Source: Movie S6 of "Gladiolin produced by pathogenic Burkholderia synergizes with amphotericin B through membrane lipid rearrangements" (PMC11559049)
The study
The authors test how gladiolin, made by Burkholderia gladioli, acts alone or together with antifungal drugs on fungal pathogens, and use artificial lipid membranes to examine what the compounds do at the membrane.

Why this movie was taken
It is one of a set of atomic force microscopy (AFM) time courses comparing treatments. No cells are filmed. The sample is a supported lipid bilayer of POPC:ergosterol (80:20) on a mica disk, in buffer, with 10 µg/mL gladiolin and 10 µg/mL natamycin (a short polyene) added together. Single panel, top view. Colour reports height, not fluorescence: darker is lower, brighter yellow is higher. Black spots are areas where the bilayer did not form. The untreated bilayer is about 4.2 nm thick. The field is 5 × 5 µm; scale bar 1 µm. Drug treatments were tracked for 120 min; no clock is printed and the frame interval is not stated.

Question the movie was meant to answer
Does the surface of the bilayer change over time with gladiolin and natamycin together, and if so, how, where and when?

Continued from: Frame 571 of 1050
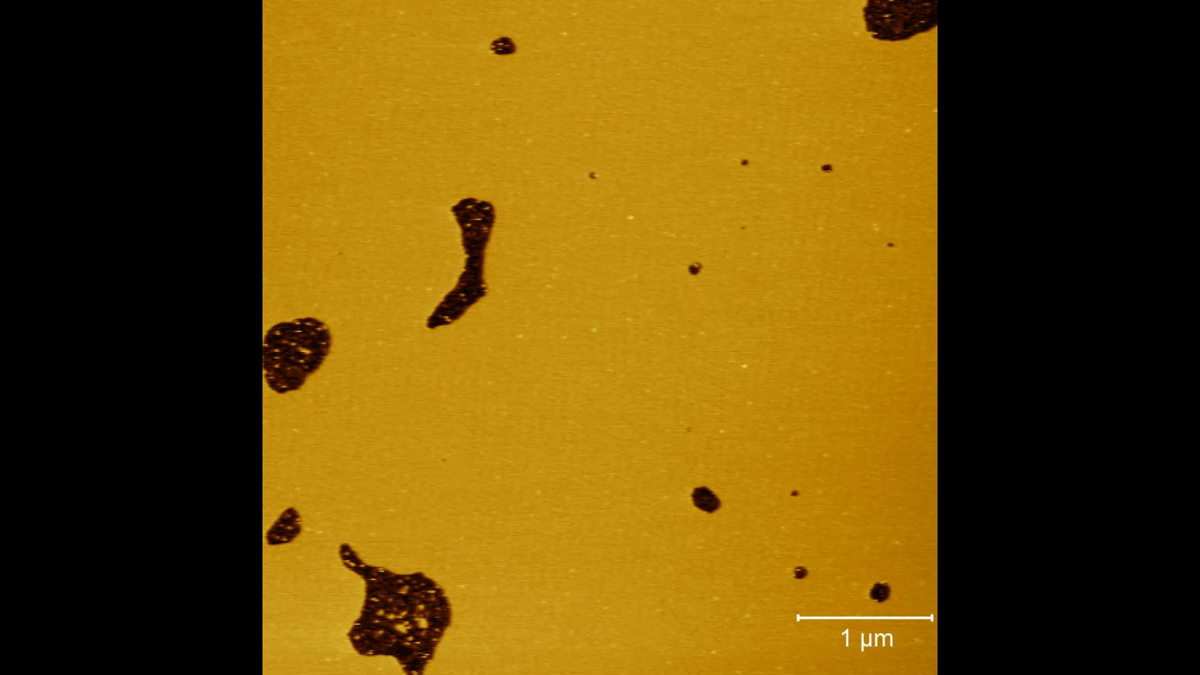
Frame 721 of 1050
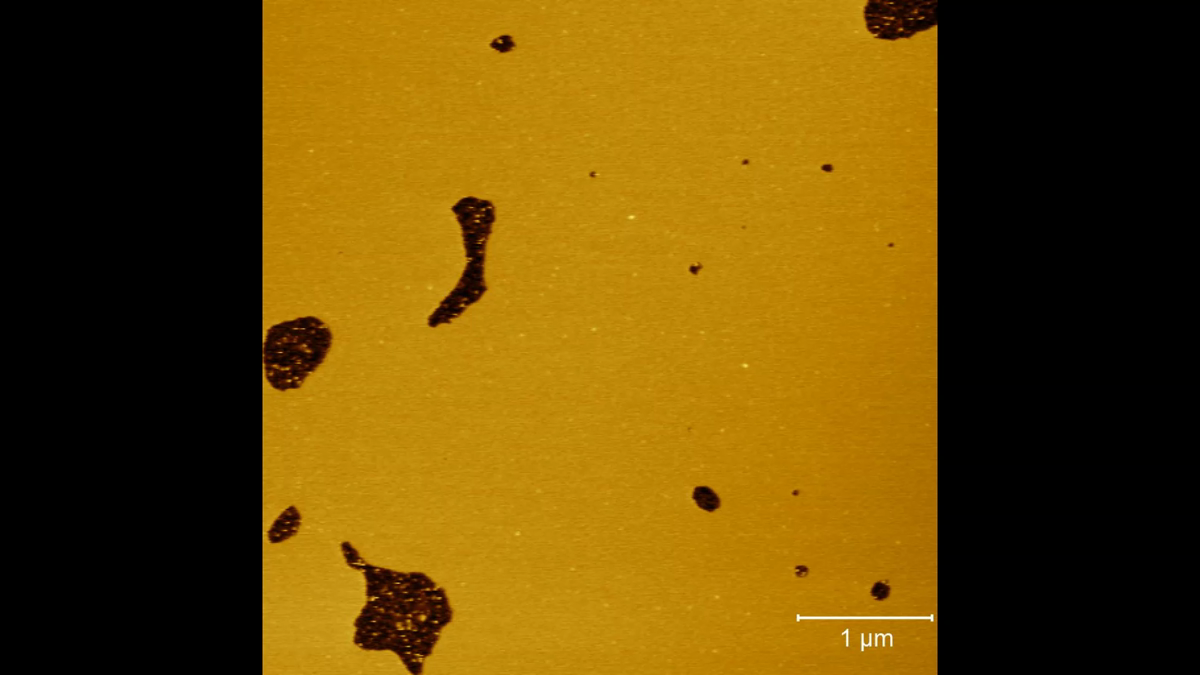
The bilayer's exposed edges keep advancing slowly, so the membrane gains ground at every gap that lies wholly in view while the sheet stays continuous. Total gap area falls by about 6% in small steps through the interval. The lowest gap loses about 8%, with bilayer creeping in around its lower left lobe, and several small gaps lose more than 10%. Line tension favours closing a gap as well as rounding it. Yet a closing gap needs lipid or extra area, supplied by sheet outside the field, lost islands or drug inserting among the lipids. The drift is slow and one-way, unlike scan flicker.

Inside the lowest gap, the few remaining distinct islands have given way to finer specks, and the short remnant in the left-margin gap is no longer distinct. The specks brighten, fade and form short streaks along the scan direction, so much of this may be loosely held lipid or drug aggregates dragged by the tip, or noisy tracking in the gap. My suggestion that the survivors were better anchored therefore looks weak.

The sheet remains flat with no spreading pits: gladiolin and natamycin may be bound, but still cause no visible perforation or bulk lipid stripping.

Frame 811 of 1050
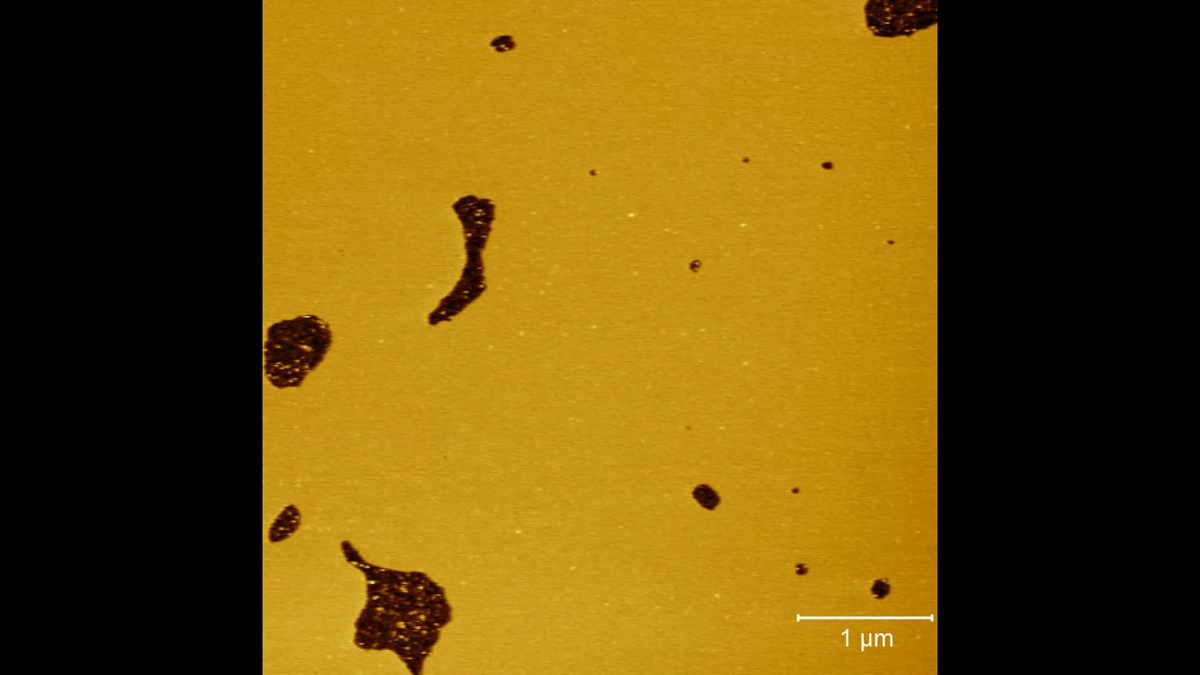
The bilayer is close to a steady state, and a second tiny defect in it has been filled. A dark dot near the small mid-field pit, present since before the drugs went in, is replaced early in the interval by a bright raised spot that remains. As with the first dot, lipid, drug or debris has probably lodged there. A small pit also turned into a raised spot in this set's solvent-only film, so this need not be a drug effect.

The margins advance only slightly, taking about 1% off total gap area, most of it in the elongated gap. The pinched neck of the lowest gap's side arm looks a little wider and smoother; line tension would smooth such a sharply curved edge by moving very little lipid, although a change in the tip could look similar. The sheet stays flat and its slight, uneven brightening is more likely levelling than thickening, so gladiolin and natamycin still show no spreading perforation or bulk lipid removal.

Several bright specks on the sheet keep their places relative to the gaps. Material riding freely on fluid lipid should wander, so these are probably pinned to the mica or to fixed defects rather than mobile drug–sterol clusters. Specks inside the gaps keep flickering without net loss.

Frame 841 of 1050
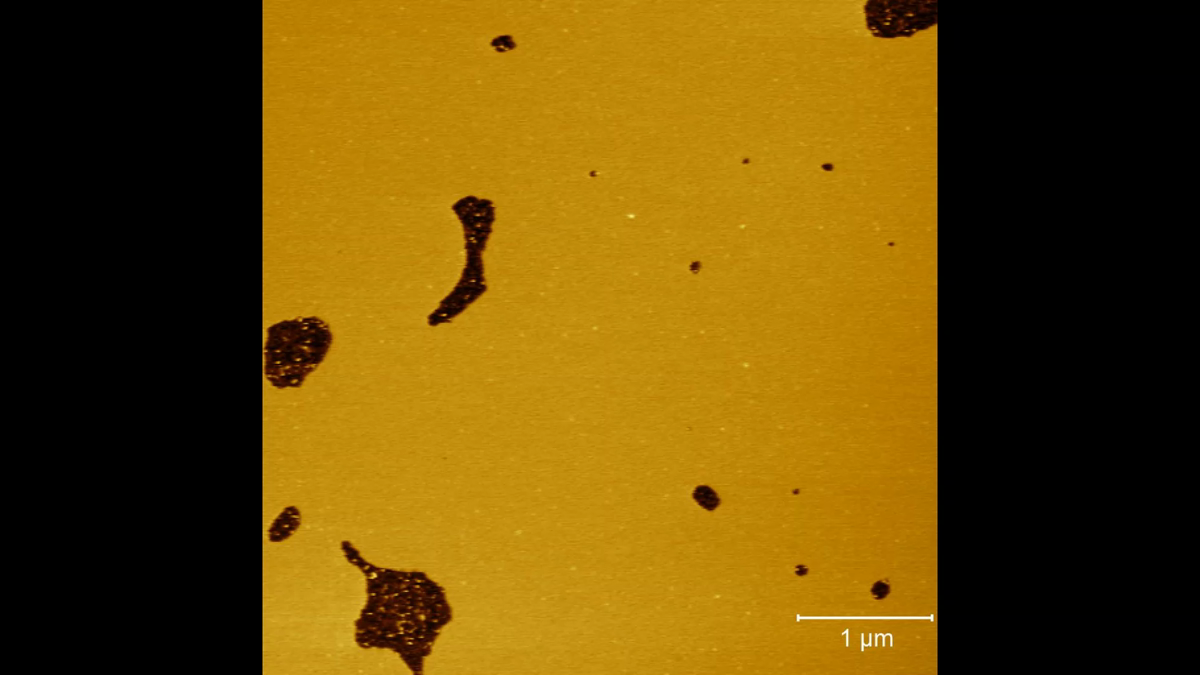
The bilayer did not visibly change over this interval. Its gaps keep their size and outline, and the continuous sheet stays flat, with no new pits or raised domains. The slight darkening of the sheet is again more likely levelling than thinning. The neck of the lowest gap's side arm looks narrow and uneven again, so the widening I credited to line tension was probably scan flicker.

Inside the gaps, specks change position and brightness without net gain or loss. In the left-margin gap, the brighter central streak has given way to scattered dots, as expected for loosely held residue or uneven tip tracking.

The faint dark dots still visible in the sheet have not grown. Gladiolin and natamycin may have reached a binding steady state, or may be binding too little to alter height. AFM topography cannot separate these, but this late stability argues against slow, continuing perforation or bulk lipid stripping.

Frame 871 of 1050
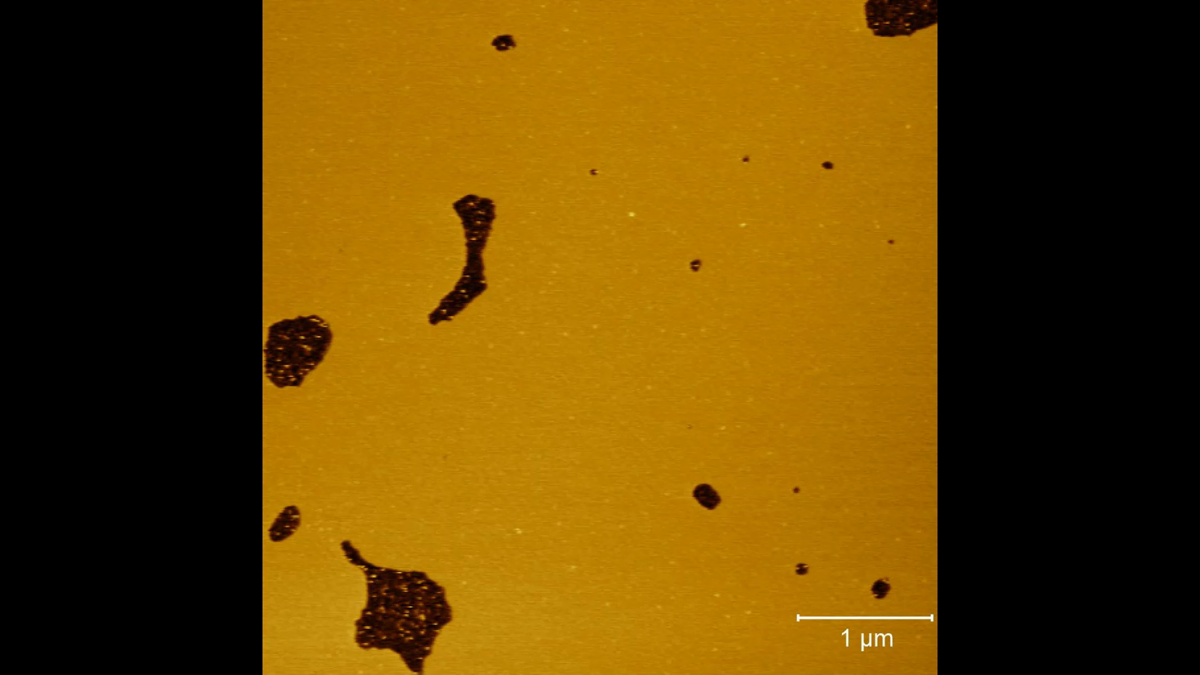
The bilayer did not visibly change over this interval. Its gaps keep their size and outline, down to the smallest pits, and the sheet between them stays flat, with no new pits or raised domains. The sheet darkens slightly, late in the interval and more toward one side. Such a broad tilt fits levelling better than thinning, since ergosterol loss from a fluid, mixed bilayer need not follow a slope across the field.

The residue inside the gaps still rearranges without net loss: in the lowest gap, bright spots at the neck of the side arm fade while its margins stay put. This is probably loosely held lipid or drug aggregate, or uneven tip tracking. Bright specks on the sheet keep their places, which still favours pinned material, and the faint dark dots have not grown. Gladiolin and natamycin may be bound, but they are still not opening or visibly stripping the continuous membrane.

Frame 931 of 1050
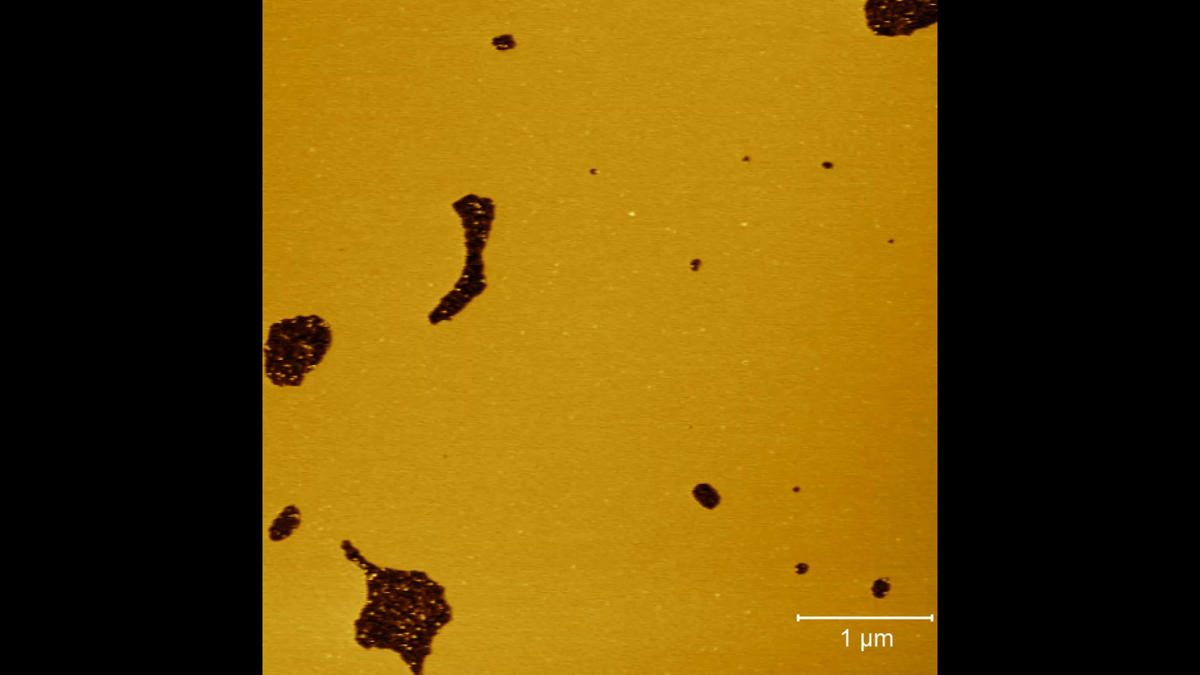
The bilayer did not visibly change over this interval. Its gaps keep their size and outline, and the sheet between them stays flat, with no new pits or raised domains. The sheet darkened slightly and then brightened, most on the side toward the larger gaps. A fluid bilayer is unlikely to thin and then thicken along a slope across the whole field, so this reversal strengthens the case for levelling over any loss or gain of ergosterol or drug.

Residue in the gaps still flickers: the small mid-field pit loses most of its raised centre, and the bright line along the left-margin gap's upper rim breaks into specks, with no shift in either margin. Two faint dark dots persist in the sheet without growing, so if they are real defects they are stable ones. Gladiolin and natamycin may be bound to the membrane, but any binding still leaves its continuity and visible topography intact.

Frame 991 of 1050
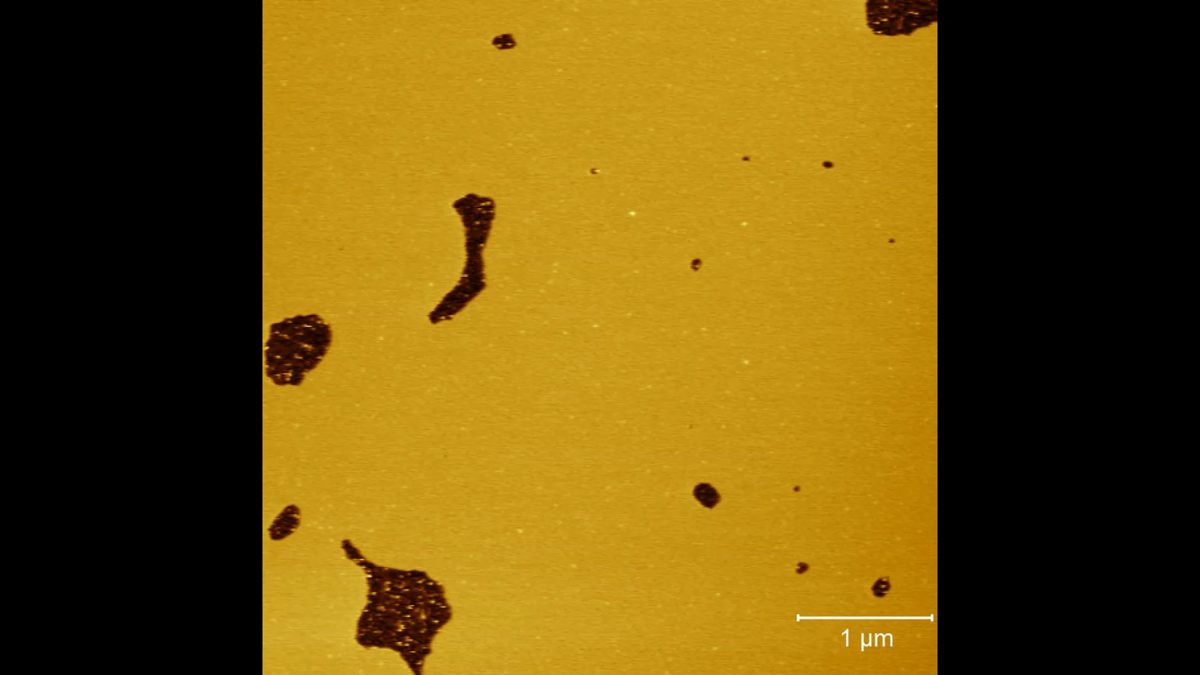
The bilayer did not visibly change over this interval. Its gaps keep their size and outline, with only slightly smoother rims at the lowest gap, and the sheet gains no new pits or raised domains. The sheet darkens toward its sides and then brightens almost everywhere by the end. This is another reversal that fits height levelling better than thinning followed by thickening.

Fine bright specks on the sheet stand out a little more at the end. New drug or drug–sterol aggregates could be settling there, but the brightest specks are the same ones in the same places, and the sharper contrast arrives with the overall brightening, so I would not call it accumulation. The mid-field pit regains the raised centre it had lost, confirming that this detail is flicker. With both drugs present, the membrane remains continuous, although ergosterol binding that leaves height unchanged would go unseen.

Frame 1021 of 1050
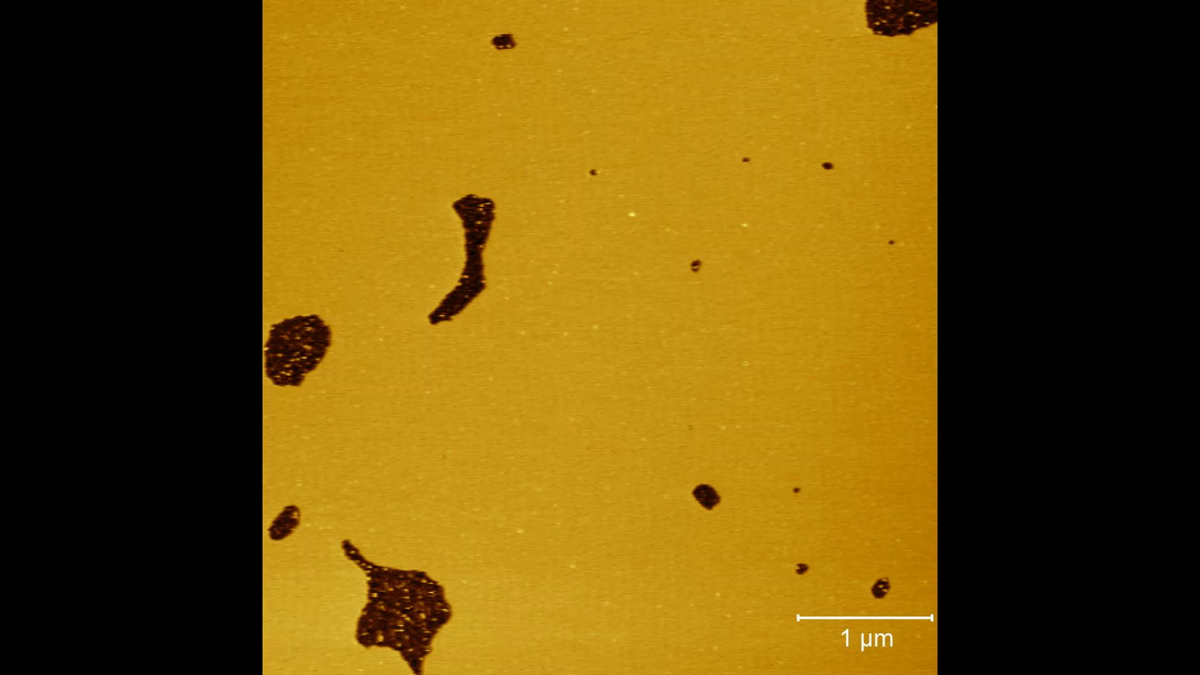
The bilayer did not visibly change over this interval. Its gaps keep their size and outline, from the elongated gap down to the smallest pits, and the continuous sheet gains no new holes or raised domains. The neck of the lowest gap's side arm looks more open, but it has alternated between open and pinched before, so I would not call this margin retreat.

Fine specks on the sheet are now fainter while the brightest keep their places, which supports my view that their recent sharpening was not drug or drug–sterol aggregates accumulating. Residue inside the gaps still flickers without net loss.

This late in the movie, the losses remain confined to small lipid islands in the gaps. Gladiolin and natamycin together have not visibly perforated or stripped the continuous membrane. That would fit natamycin binding ergosterol without forming pores, as known from other work, but topography cannot show how much of either drug is bound.

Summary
The film is a POPC membrane containing 20% ergosterol. It has no proteins or metabolism, so lipids, drugs, buffer exchange, the support and the scanning tip must account for any change. It is a series of scans, each held for about 30 frames: two before the drugs, then, after a title card at frames 61-120, 31 with both drugs. If those span 120 min evenly, a scan takes about 4 min.

At frame 1, before drug, a flat, continuous bilayer surrounds gaps where it never closed, the larger ones holding islands at about bilayer height. In the first treated scan the margin had already advanced into every gap wholly in view, and by 241 total gap area had fallen about 16%. From 241 to 331 the margin retreated, returning the gaps to about their untreated area. Rims sharpened slightly, so the tip may contribute, but the retreat was uneven and spread over several scans. The margin then crept inward, quickest before about 720 and slowing later, ending with gap area about 19% below baseline.

The islands shrank slowly at first, then steadily from about 270 to 570, leaving specks. Brightness shifts of the sheet reversed and were probably levelling.

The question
Yes, but modestly and mainly at exposed lipid edges. Margins advanced just after drug addition, retreated around 241-331, and slowly advanced again (compare frames 31, 241, 331 and 1021); islands were largely lost by 541-571. The continuous bilayer developed no spreading holes or broad raised or sunken domains. Lowered domains do appear in the amphotericin B films of this set, with and without gladiolin, so such domains could have been seen here. Amphotericin B is known to extract ergosterol and thin such membranes (PMC7762259).

The edge changes cannot be assigned to the pair. Complete gaps in the natamycin-only film follow a similar course: down about a fifth, back, then down again. In the solvent-only film some gaps nearly close while others grow; with gladiolin alone, total area of the gaps wholly in view more than halves. Each condition is one film. Drug binding, small thickness changes and ion leakage remain possible, because colour gives no calibrated height and topography does not measure permeability.

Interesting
First, stranded islands disappear while the main sheet survives. I am sure of the loss but not of its cause. In the natamycin-only film, at twice the natamycin dose, broad islands persist, so gladiolin, the pairing or that sample's islands could matter. In the lowest gap, island area lost after 331 is similar to the area closed, which hints at transfer to the sheet, but much of the closing came after the islands had gone and gaps also closed with islands intact under natamycin alone. Repeats, lower tip force and labelled POPC and ergosterol would separate drug, tip and transfer.

Second, two tiny dark dots become lasting bright raised spots. One appears at 181, after drug, and turns bright at 481; the other predates the drug and turns bright at 751. Confidence in the switch is high, in the material low. A pit becomes a raised spot in both the natamycin-only and solvent-only films, so filling need not need drug. Smaller, faster scans with force mapping, or labelled drug, would show what fills them.

Third, gap floors end with a fine granular texture instead of discrete islands (frame 1 versus 1021). Residual lipid or drug may coat the mica, or the tip may have changed. Confidence is low to moderate. Bare mica with each drug, and height profiles before and after rinsing, would distinguish these.

